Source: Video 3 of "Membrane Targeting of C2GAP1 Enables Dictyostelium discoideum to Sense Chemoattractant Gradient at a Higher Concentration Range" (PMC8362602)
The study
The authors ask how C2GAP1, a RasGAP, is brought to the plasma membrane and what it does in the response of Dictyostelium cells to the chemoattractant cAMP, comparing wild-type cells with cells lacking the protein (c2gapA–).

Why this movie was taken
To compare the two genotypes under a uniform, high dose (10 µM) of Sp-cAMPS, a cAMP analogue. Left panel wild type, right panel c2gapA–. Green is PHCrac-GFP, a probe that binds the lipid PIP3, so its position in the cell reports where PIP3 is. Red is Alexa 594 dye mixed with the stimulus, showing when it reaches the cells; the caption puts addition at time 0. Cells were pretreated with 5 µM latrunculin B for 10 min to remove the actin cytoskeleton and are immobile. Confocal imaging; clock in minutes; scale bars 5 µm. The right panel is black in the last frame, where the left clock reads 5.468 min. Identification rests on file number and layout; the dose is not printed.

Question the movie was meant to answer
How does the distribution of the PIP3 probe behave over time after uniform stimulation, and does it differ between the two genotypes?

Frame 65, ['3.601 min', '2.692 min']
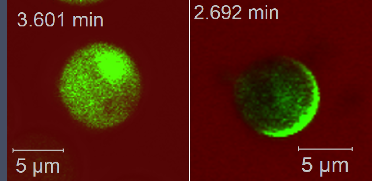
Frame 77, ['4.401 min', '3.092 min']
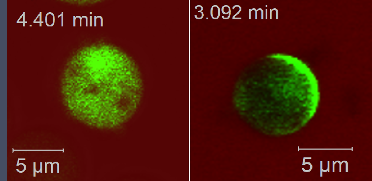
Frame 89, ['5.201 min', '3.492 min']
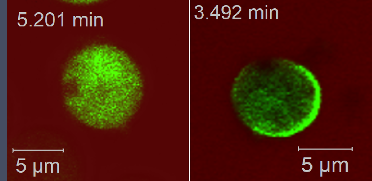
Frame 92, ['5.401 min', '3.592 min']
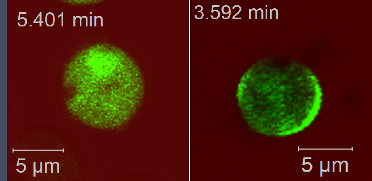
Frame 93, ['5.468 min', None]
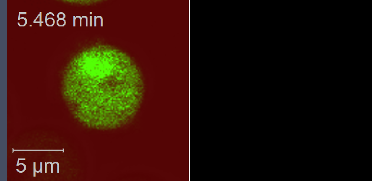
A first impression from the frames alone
A second PIP3 site ignites repeatedly at the far pole and alternates with the main domain. Seen: a faint far-side patch appears at frame 82 while the main crescent is strong. By frame 87 the far patch is the brightest membrane and the main domain is thin and broken. At frame 89 the main side is strong again and the far patch is gone. By frame 92 the far side is bright again in about the same place. The two far-side maxima are about 10 s apart. Inference: this resembles pole-to-pole competition or antiphase switching between two excitable sites, rather than steady wave travel. The receptor input is nominally uniform and F-actin is presumably absent, so competition for PI3K, Ras activators, substrate or probe could couple the poles. Only one and a half cycles are seen, and rolling or focus change could contribute.

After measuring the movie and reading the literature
Signalling patch briefly flares on cell's far side
Late in the movie of one mutant amoeba, a second patch of the PIP3 probe grows on the side opposite the main patch as that patch shrinks, fades within about 4 seconds and starts to return once, but a single optical slice of a slightly moving cell cannot show whether two sites truly compete.

What is missing comes first. Deciding between one 3D domain, a tilting cell and two competing sites needs a z-stack, a membrane marker and a longer record. None exists, and the evidence is one mutant cell, one complete event and the start of a second.

After uniform Sp-cAMPS, this actin-depleted cell makes one brief PIP3 response, recovers, then builds a lasting crescent from about frame 40. The finding concerns its last 20 s.

The observation holds. With the outline taken from the dye-excluding red channel, the far rim rises from a baseline of 66 (SD 48) to 1209 at frame 87, falls to 81 by frame 89, and rises to 535 at frame 92. The main crescent's arc shrinks from 150 to 20 degrees, re-expands to 175 and shrinks to 120. The two are nearly mirror images (r -0.98; -0.93 for frame-to-frame changes). Dye background, edge measure and outline area barely change.

The interpretation, two excitable poles competing, is only partly supported: antiphase is seen, competition is untested. Against a clean switch, the domain that returns is displaced through the bottom of the cell, the main rim stays bright at frame 92, and main-pole brightness, though saturated, gives only r -0.66. The cell also moves: a vacuole-like notch swings by up to 45 degrees and the interior decorrelates. Removing notch angle and cell height leaves r -0.86, and these measures add almost nothing once arc is known. That weakens rocking as the main cause, but they are poor gauges of tilt.

My preferred reading is one 3D wave system sampled in a single section. Its direct support is modest. The rim gains signal between frames 87 and 89 while the cytosol stays level, but the total in-plane rise is barely beyond baseline variation. The case rests mainly on published whole-membrane imaging of latrunculin-treated cells, where vertical waves and spots that repeatedly appear and disappear are described, and on modelling. What is left as new is the setting and the short 10 s interval.

The source paper reports only a secondary, persistent accumulation. Fig. 3A shows single crescents to 180 s; Fig. 3B ends at 200 s. Figs. 1 and 2 and the supplement do not show this experiment. No other movie opened can test it.

Verdict: a real, unreported redistribution in one cell, best read as a new case of known PIP3 wave behaviour.

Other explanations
1. Rocking, rolling or small focus change as main cause: about 22%. For: notch swing, interior decorrelation, centre shift; far against notch r -0.62, against cell height r -0.83. Against: once arc is accounted for, notch and height explain almost nothing (partial r 0.07 and 0.19), while far-arc stays -0.86; outline area steady; rigid in-plane rotation excluded, as the notch turns clockwise over 82-87 while the crescent centre does not. Roll about an axis near the notch is not excluded, and these are weak proxies for tilt.
2. Genuine two-site antiphase switching by competition: about 15%. For: r -0.98 and -0.93 for changes, fixed far site, dark gaps to frame 86, total in-plane signal not clearly out of its baseline range. Against: one event plus a start; main rim stays bright at frame 92; returning domain elsewhere; both coexist in 84-87.
3. Display or noise artefact: under 3%.

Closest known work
Nearest: PMC8479871 (opened passages): whole-membrane PIP3 in latrunculin/caffeine-treated Dictyostelium; horizontal, vertical and transient spot waves; multiple domains said to be limited by lateral inhibition through the cytosol. Same: actin-inhibited round cells, moving and reappearing domains. Left as new: only the setting (RasGAP null, uniform Sp-cAMPS) and the 10 s interval, in one cell.
PMC11079865 (opened passages): model; vertical fronts, up to two domains, secondary domains in larger cells than this one.
PMC6432713 (opened passages): Ras/PIP3 travelling waves with latrunculin; disconnected Ras waves in pi3k1-5 and pten nulls; no RasGAP null in the passages read.
PMC9630474 (opened passages): review; second Ras activation in c2gapA- cells, no spatial alternation in the passages read.
PMC13163001 (opened passages): same lab, c2gapA- PIP3 in gradients; its 'oscillatory' refers to C2GAP1 recruitment and Galpha2 binding.
Hörning and Shibata 2019 and Xu 2017 were seen only as citations.

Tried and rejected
Noise or dye/background change as cause. Rigid in-plane rotation. Right-pole brightness as the alternation measure: saturated, replaced by arc length. In-plane non-conservation as strong proof of a 3D domain: withdrawn, total change is at the edge of baseline variation. Motion measures as the driver of the antiphase: partial correlations near zero. Video 4 as a repeat: dose too low, too short.

